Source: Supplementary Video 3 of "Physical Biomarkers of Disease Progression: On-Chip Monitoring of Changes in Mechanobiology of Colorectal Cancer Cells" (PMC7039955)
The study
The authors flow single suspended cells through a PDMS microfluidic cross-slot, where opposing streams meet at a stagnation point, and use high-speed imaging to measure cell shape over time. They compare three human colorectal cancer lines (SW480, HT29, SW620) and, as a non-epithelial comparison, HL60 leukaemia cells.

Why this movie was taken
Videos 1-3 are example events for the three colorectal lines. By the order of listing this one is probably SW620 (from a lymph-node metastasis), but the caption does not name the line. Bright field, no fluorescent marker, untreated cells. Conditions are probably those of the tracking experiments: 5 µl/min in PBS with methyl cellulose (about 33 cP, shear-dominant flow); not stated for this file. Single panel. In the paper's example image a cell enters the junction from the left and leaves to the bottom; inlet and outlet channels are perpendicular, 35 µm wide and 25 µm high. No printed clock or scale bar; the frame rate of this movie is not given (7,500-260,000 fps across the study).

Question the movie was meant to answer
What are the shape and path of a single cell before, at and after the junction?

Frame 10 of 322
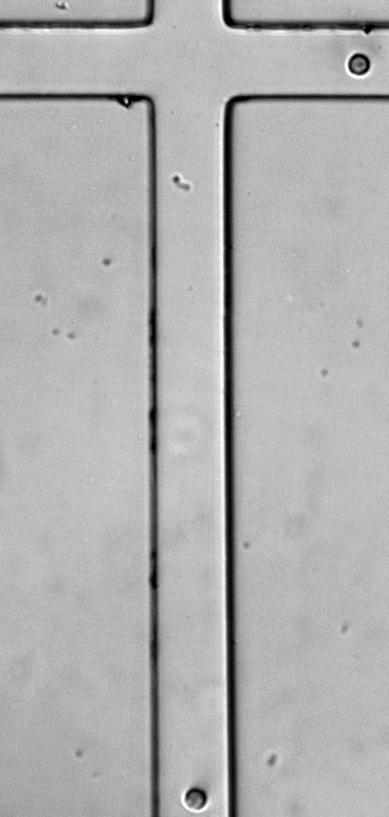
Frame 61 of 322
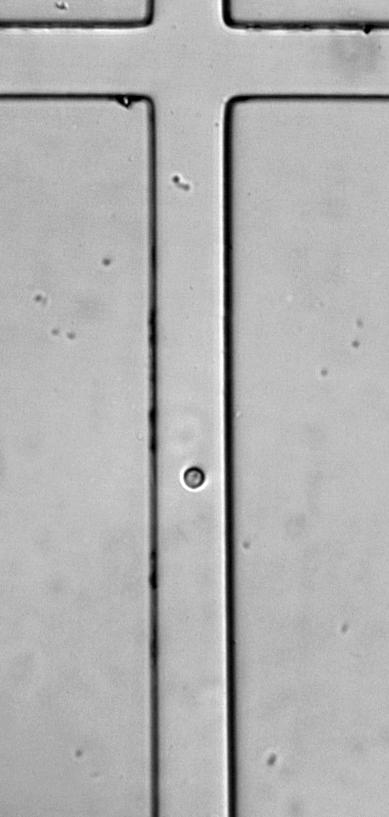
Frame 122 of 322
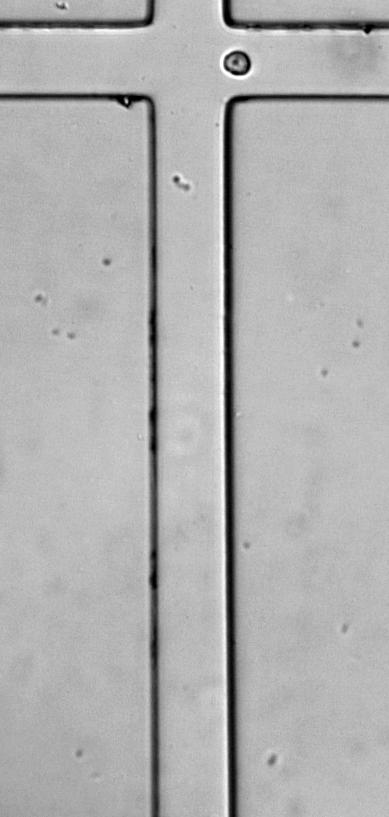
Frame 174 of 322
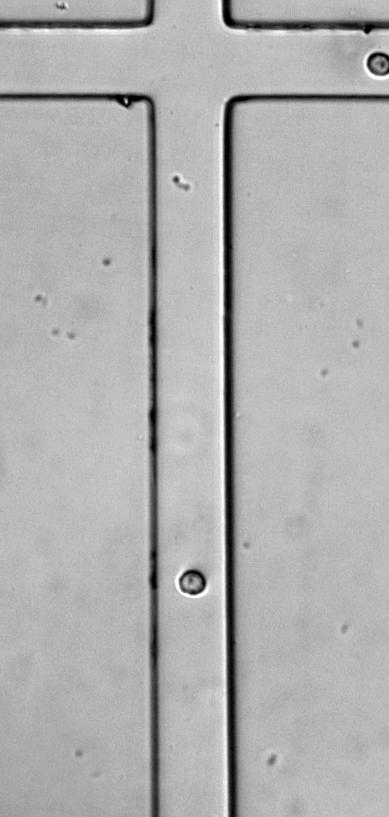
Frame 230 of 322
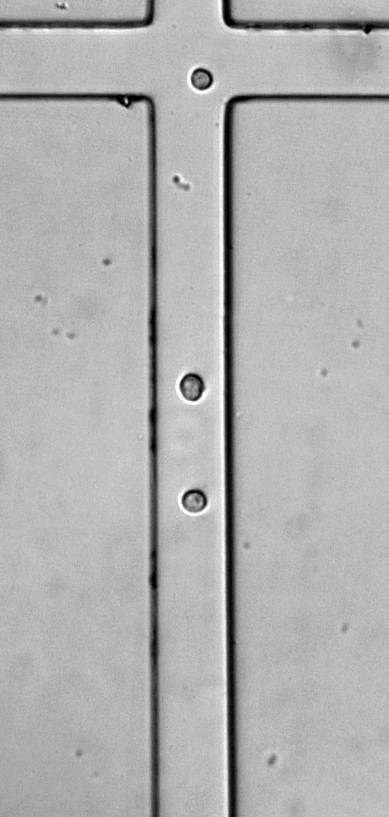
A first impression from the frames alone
Two cells of similar size and path strain by very different amounts; the roundest strains least and recovers fastest. Seen: the circular cell goes from equal axes to about 1.05 (strain gain about 0.03) and recovers in about 9 frames. The slightly larger oblong cell goes from 0.89 to 1.05 (gain about 0.08) on a similar near-midline path with similar slowing. Known: cortical actomyosin tension both rounds a suspended cell and resists stretch. Inference: resting roundness and deformability may share one cause, so pre-load shape could be a usable covariate of stiffness. With one cell per class this is a lead only, and rotation of the oblong cell may supply part of its apparent gain.

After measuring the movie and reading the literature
A round cell stretched less than its match
Two cancer cells of nearly the same size took almost the same path through the same flow, yet the slightly oval one stretched about 2.4 times more than the round one; whether roundness marks stiffness in general is unproven, because the trend seen across the six cells of this film was not seen in the paper's other two films.

Two cells in this movie make a close natural comparison. They differ in radius by about 2%, enter at the same height and speed, slow by nearly the same fraction and see nearly the same strain history round the corner. One is almost circular; the other has an inlet anisotropy of 0.065. The round cell gains 0.032 of strain, the oval one 0.082. The first reader's numbers are right, for this one pair.

The obvious worry was that a turning oval looks like stretching. Texture inside the oval cell turned only 4-5° by its peak, worth about 0.005. Removing rotation leaves 0.032 versus 0.076; whole-image registration gives 0.025 versus 0.075; a second edge gives 0.029 versus 0.081. Imposed synthetic stretches are read back accurately. Tumbling out of the plane and differing depth cannot be tested directly in one view, but are unlikely given near-constant area and equal speed.

Recovery is softer evidence. The exponential time is 9.7 versus 19.3 frames, shortest of six. Yet with the dark-ring contour the pair does not separate (22 versus 24) and two other cells recover faster. Earlier work in this device found softer, latrunculin-treated cells recovering faster, so speed of recovery is not a clean stiffness reading.

Does roundness predict stiffness? Across the 6 cells here, rotation-corrected strain rises with inlet anisotropy (r about 0.9, permutation p about 0.01), also with size or slowing held fixed. Against it: the test was chosen after looking; dropping the round cell leaves p=0.11; the order is not strict; recovery time does not follow ovalness; and the fitted coupling of the round cell equals that of one oval cell. Neither of the two other movies shows the trend, with four usable tracks each, and near size-matched cells there mostly go the other way. Those films hold other lines, blebbed cells and truncated tracks, so they weaken the idea without closing it.

The ovalness is largely the cell's own: it turns with the cell and persists in the outlet. The source paper treats negative inlet strain as confinement and uses initial strain as a classifier input, without relating it to strain gain in what I saw; Fig 2 and supplement pages 2-5 were not viewed as images.

Seen: a rotation-free, 2.4-fold or greater strain difference in one matched pair. Inferred: greater compliance. Unproven: roundness as a covariate. Untested: cortical tension, viability and cell-cycle stage.

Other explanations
1. In-plane rotation of a body-fixed oval. Tested, rejected as main cause of the pair difference: 4-5° at peak is worth about 0.005 of 0.082. It does inflate gains by 0.011-0.017 in tracks 1, 2, 3 and 5 and alters their outlet strain. About 3%.

2. Out-of-plane tumbling. Not directly testable in one view. Unlikely: in the oblong cell one axis shrinks while the other grows, area changes by under 1%, affine R² 0.99. About 4%.

3. Different load. In-plane load matched to about 3%; depth only inferred. About 5%.

4. Oval shape made by the inlet flow. Disfavoured: the oval turns with the cell and persists in the outlet at D about 0.05.

5. Geometric amplification by an oval outline. The synthetic stretch of the oval cell reads back 0.081 for 0.08, so the measurement adds none; extra hydrodynamic stress on an oval was not modelled.

6. The round cell is dying or in another cell-cycle stage. Not excluded and not testable here; about 25% as the reason it is stiff. Compatible with a real compliance difference.

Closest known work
NEAREST: PMC5133672 (opened by keyword). Same: cells stretched in a microfluidic junction and scored on 15 mechanical and shape parameters, some noted as correlated. Differs: no inlet-roundness against strain relation in the passages read; its correlation table (SI) was not opened, so a prior report cannot be excluded.

PMC6346011 (opened by keyword): takes initial shape into account because non-spherical cells bias stiffness; removes shape, does not use it as a predictor.

PMC9054269 (opened by keyword): channel-axis measures are affected by cell rotation; no roundness-stiffness link seen.

PMC6445007 (opened by keyword): over 20 parameters; none seen linking inlet roundness to strain.

PMC6428867 (opened by keyword): same group and device; latrunculin-treated cells are softer yet recover faster, which speaks against reading fast recovery as stiffness.

PMC4275901 (opened by keyword): blebbistatin lowers suspended-fibroblast stiffness threefold, for the tension idea; but myosin forces also deform cells from the round shape, and stiffening on blebbistatin is mentioned for optical-stretcher cells, against it.

PMC10165398 (search listing only): actomyosin-dependent rounding on detachment.

LEFT AS NEW: one size- and load-matched pair with a rotation-corrected strain difference, and a 6-cell within-movie trend.

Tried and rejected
As causes of the pair difference: in-plane rotation, outline definition, size, speed, path, slowing. As a general rule: recovery time against D0 (r=0.28); roundness-strain trend in the other movies (0 of 2). Bounding-box strain was noisier than second moments. One track (other2, 375-429) is two touching objects and was left out of the final test; with it the other2 contour r was +0.25 instead of -0.25. Literature searches found nothing direct on roundness predicting stiffness in suspension.

